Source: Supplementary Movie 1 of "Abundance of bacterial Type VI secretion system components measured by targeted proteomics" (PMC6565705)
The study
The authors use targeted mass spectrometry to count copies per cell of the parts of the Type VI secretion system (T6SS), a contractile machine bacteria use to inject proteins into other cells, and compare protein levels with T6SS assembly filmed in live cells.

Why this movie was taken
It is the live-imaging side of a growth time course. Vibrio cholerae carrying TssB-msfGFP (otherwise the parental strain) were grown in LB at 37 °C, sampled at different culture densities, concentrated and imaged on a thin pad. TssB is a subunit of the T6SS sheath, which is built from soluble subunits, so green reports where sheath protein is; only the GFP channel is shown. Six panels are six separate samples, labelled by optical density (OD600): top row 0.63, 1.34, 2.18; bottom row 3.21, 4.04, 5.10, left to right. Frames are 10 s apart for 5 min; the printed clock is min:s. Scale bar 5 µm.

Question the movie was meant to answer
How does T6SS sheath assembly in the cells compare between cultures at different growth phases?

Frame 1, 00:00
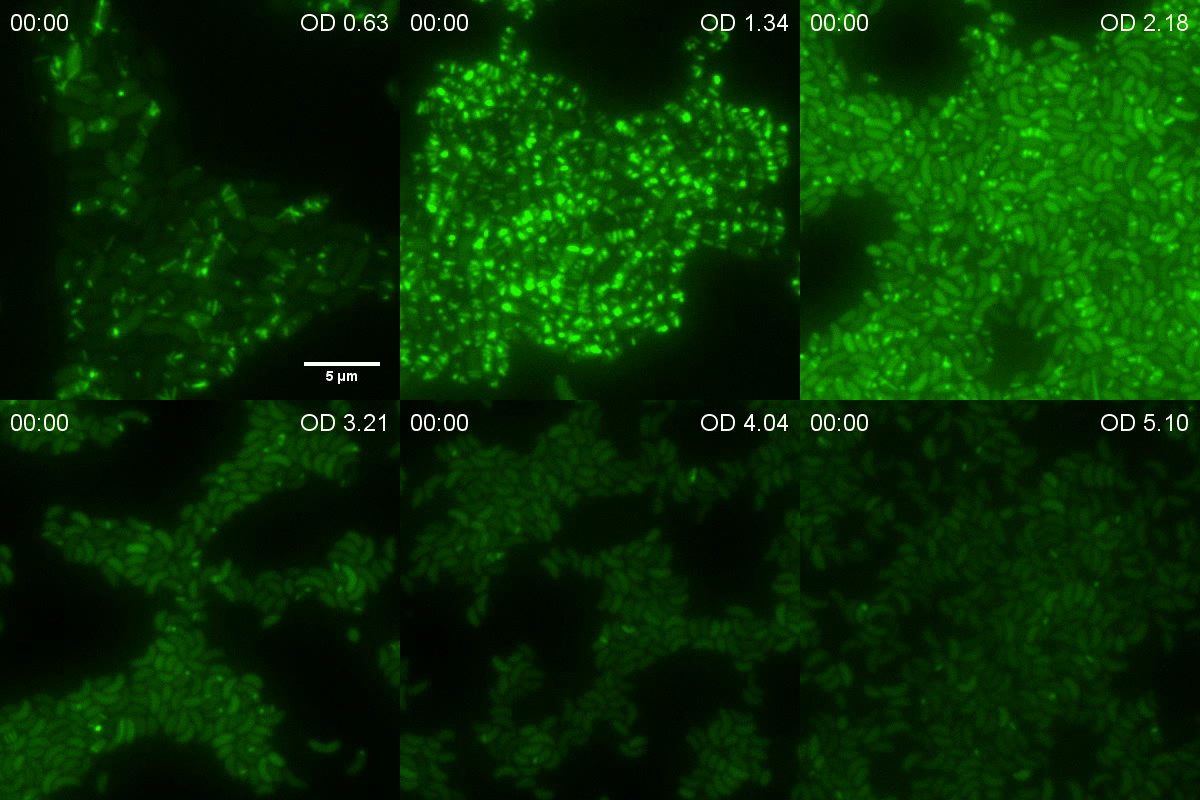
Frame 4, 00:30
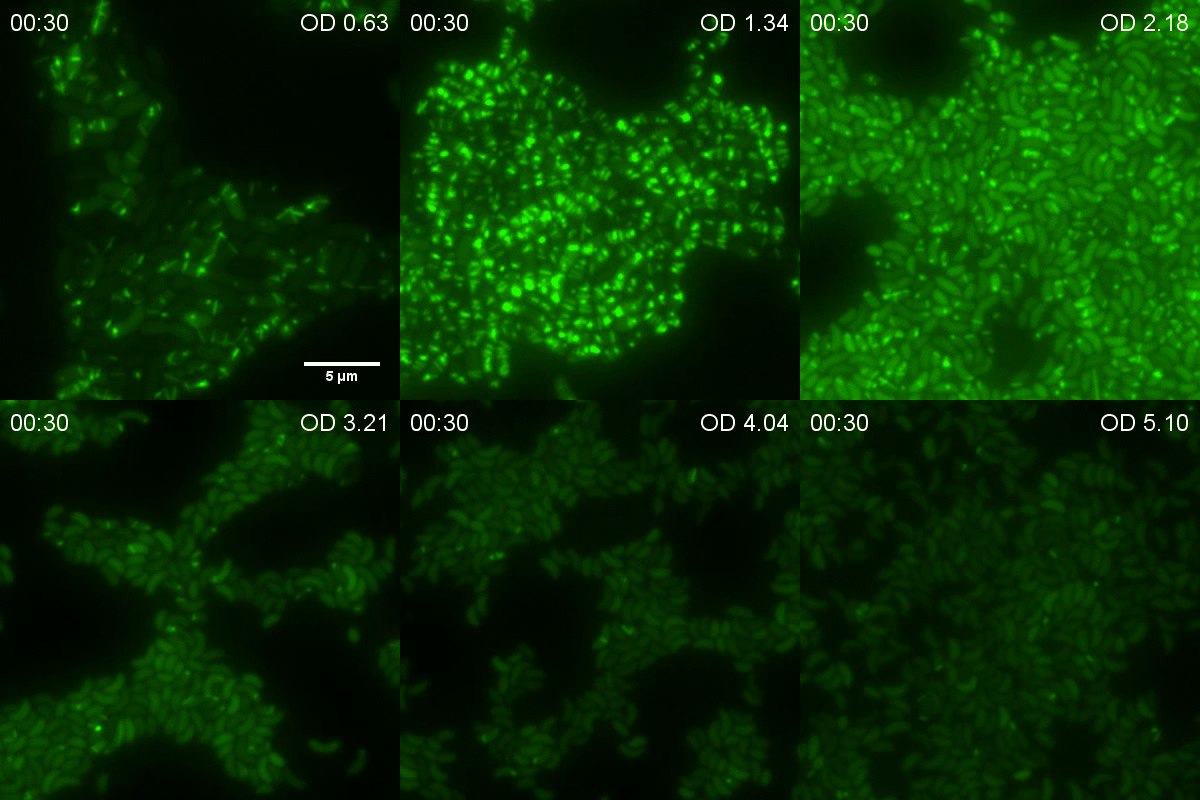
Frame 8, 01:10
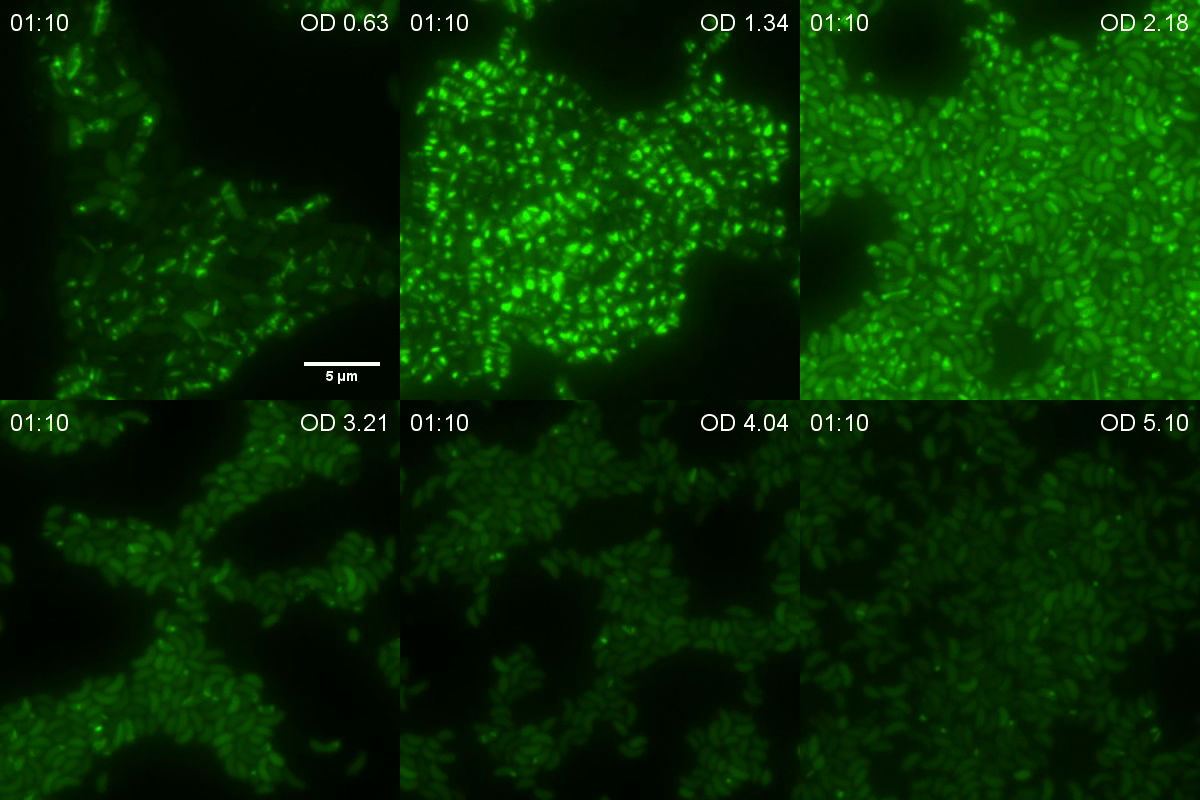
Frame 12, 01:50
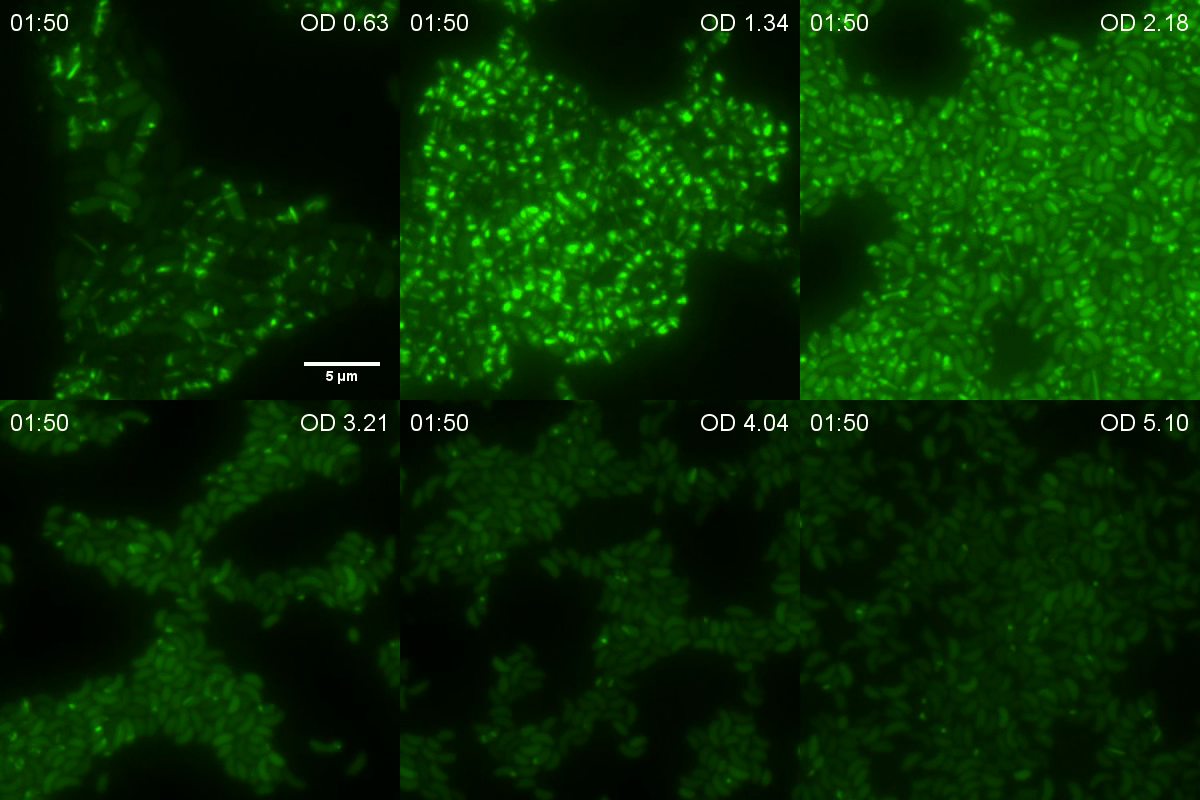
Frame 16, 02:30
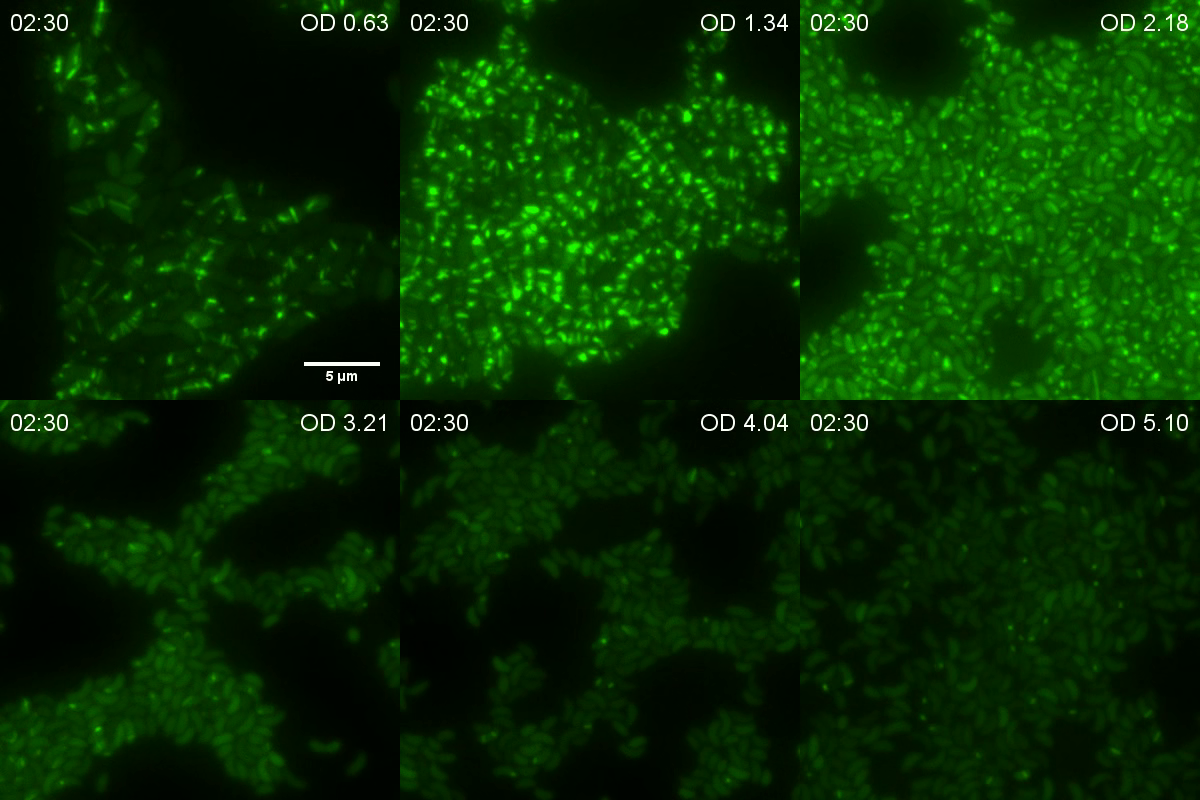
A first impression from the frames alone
Extended sheaths that do not fire for minutes may be a class at OD 2.18, not a single oddity. Seen: the long streak beside the left gap stays near 2.3 µm from about 0:40 to 5:00. The close-ups show at least one more candidate that the notes missed: a thin straight streak near the lower edge, present from 0:00 to 5:00. A fainter thin oblique streak in the middle of the field appears around 0:50-1:00 and is still traceable minutes later. None visibly shortens and brightens. Two OD 0.63 sheaths shortened after roughly 60-90 s, and one at OD 5.10 after about 10 s. Established: an extended sheath is metastable and normally contracts; ClpV acts mainly on contracted sheath. Inference: at this growth phase some baseplates may support polymerisation but not trigger firing, perhaps because a part is missing or the cell receives no mechanical or contact trigger. Such sheaths would hold TssB without injecting. A stable non-T6SS filament or aggregate is possible but should not be so straight and thin.

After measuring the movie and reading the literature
Some bacterial harpoons stay loaded for minutes
In one dense culture of cholera bacteria, five fully or nearly fully built injection sheaths stayed extended without firing until the film ended (four of them for 200 seconds or more); long holding is already known in this species, and five hand-followed cases cannot show a separate non-firing class.

The tests that would settle this come first: a longer film, ClpV, TagA and baseplate labels, and a second field or culture. None can be run here, so the cause is untested.

Bacteria build a type VI sheath, contract it to fire, and recycle it. The first reader saw sheaths at OD 2.18 that seemed not to fire and proposed a class held back at that phase.

The observation holds. All three named streaks are real and I found two more. In total 5 of 5 long streaks followed at OD 2.18 were unfired when the film ended, after about 140 to at least 290 s. Their width matches sheaths that fire at OD 0.63. The lower-edge streak kinks, and the left one is 1.7-2.0 um, not 2.3, and might be two overlapping structures. Drift, repeated frames and saturation do not explain them. Signal per cell is steady after bleaching correction, so the cells are not leaking. The middle streak grows, stops, and stays.

The class idea is weaker. At OD 0.63, 7 of 9 readable long streaks fired, but 2 of 9 did not before the film ended, so holding is not confined to OD 2.18. The three measured ones fired about 140-145 s after appearing, later than the reader's 60-90 s. In the chloramphenicol movie at 20 min, 1 of 4 long streaks holds throughout and 3 fire, although TssE has fallen about 70% and VasX about 60%. Low levels of those proteins therefore do not by themselves prevent firing. No protein was measured near OD 2.18.

What favours a shift is that I found no firing long sheath at OD 2.18. A pasted firing sheath was recovered in 11 of 14 places at contrast 23.5, but in 3 of 14 at 16, so faint ones would be missed. All streaks were chosen by eye, partly because they persist, and come from one field. I do not treat the statistical comparison in a check as a test.

The source paper counts sheaths per cell and gives no waiting times in the text or in Figs 3 and 4. The nearest known work reports that wild-type V. cholerae sheaths wait up to 220 s, on average 50 s, presumably held by TagA. One streak here clearly exceeds that and another probably does. In a field of hundreds of cells, a long tail could give this.

I read it as a new instance of known prolonged extension. Slower firing near stationary phase stays open at about 15%.

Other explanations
1. Growth-phase class that cannot fire (missing baseplate part or trigger): about 15%. For: 5 of 5 unfired at OD 2.18. Against: 2 of 9 also unfired at OD 0.63; after 20 min chloramphenicol, with TssE down about 70% and VasX about 60%, 3 of 4 long sheaths still fire, so low TssE/VasX does not by itself stop firing; delta-tssE static bars look different; no protein sample near OD 2.18. Needed tests (longer film, ClpV and baseplate labels, bleaching) cannot be run here.
2. Successive sheaths in one place: about 5%. Against: no gap in kymographs at 10 s; A remains open because of its bright ends.
3. Dead cells or free sheaths: about 5%. Against: C and D gained subunits and signal is conserved. B is weakest: no birth seen, longer than most neighbours.
4. Non-T6SS filament or aggregate: about 3%. B bends; C and D grow like sheaths.
5. Drift, repeated frames, saturation: excluded.

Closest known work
PMC6745524 (nearest; passages opened), Schneider 2019: wild-type V. cholerae sheaths stay extended up to 220 s before contraction, mean 50 s, n=150, presumably anchored by TagA; in about 27% TssA leaves after extension and a prolonged extended period follows. Same: long extended wait in a functional strain. Differs: logarithmic growth and waits ending in contraction. It also reports P. aeruginosa H2-T6SS sheaths extended at least 5 min. New here: only that waits of 200 to >=290 s occur at OD 2.18, and in one chloramphenicol-treated cell.
PMC7545191 (passages opened): long pole-to-pole sheaths in non-contractile mutants, and in contractile cells with TssM overexpression or without TagA. Baseplate mutants with ordinary sheath made no contractile sheaths, which counts against a missing-part reading.
PMC5511345 (passages opened): sheath length limited by cell size.
PMC5797969 (abstract only): sheath mutations abolish contraction.

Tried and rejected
A low-threshold 18 px line filter was swamped by cell edges and rows of dots, also at OD 5.10; not used as a count. OD 1.34 long streaks were too crowded to classify. Lysis, drift, repeats and saturation tested and rejected. Log-rank withdrawn as a test: selected cases. Against my tail reading: two waits beyond 220 s and no firing long sheath at OD 2.18. Against the class reading: unfired cases at OD 0.63 and firing with low TssE after chloramphenicol. Faint firing sheaths at OD 2.18 would be missed (3/14 recovered). Foci at OD 2.18 rose from 240 to 383 during imaging, so those cells were not in a steady state.

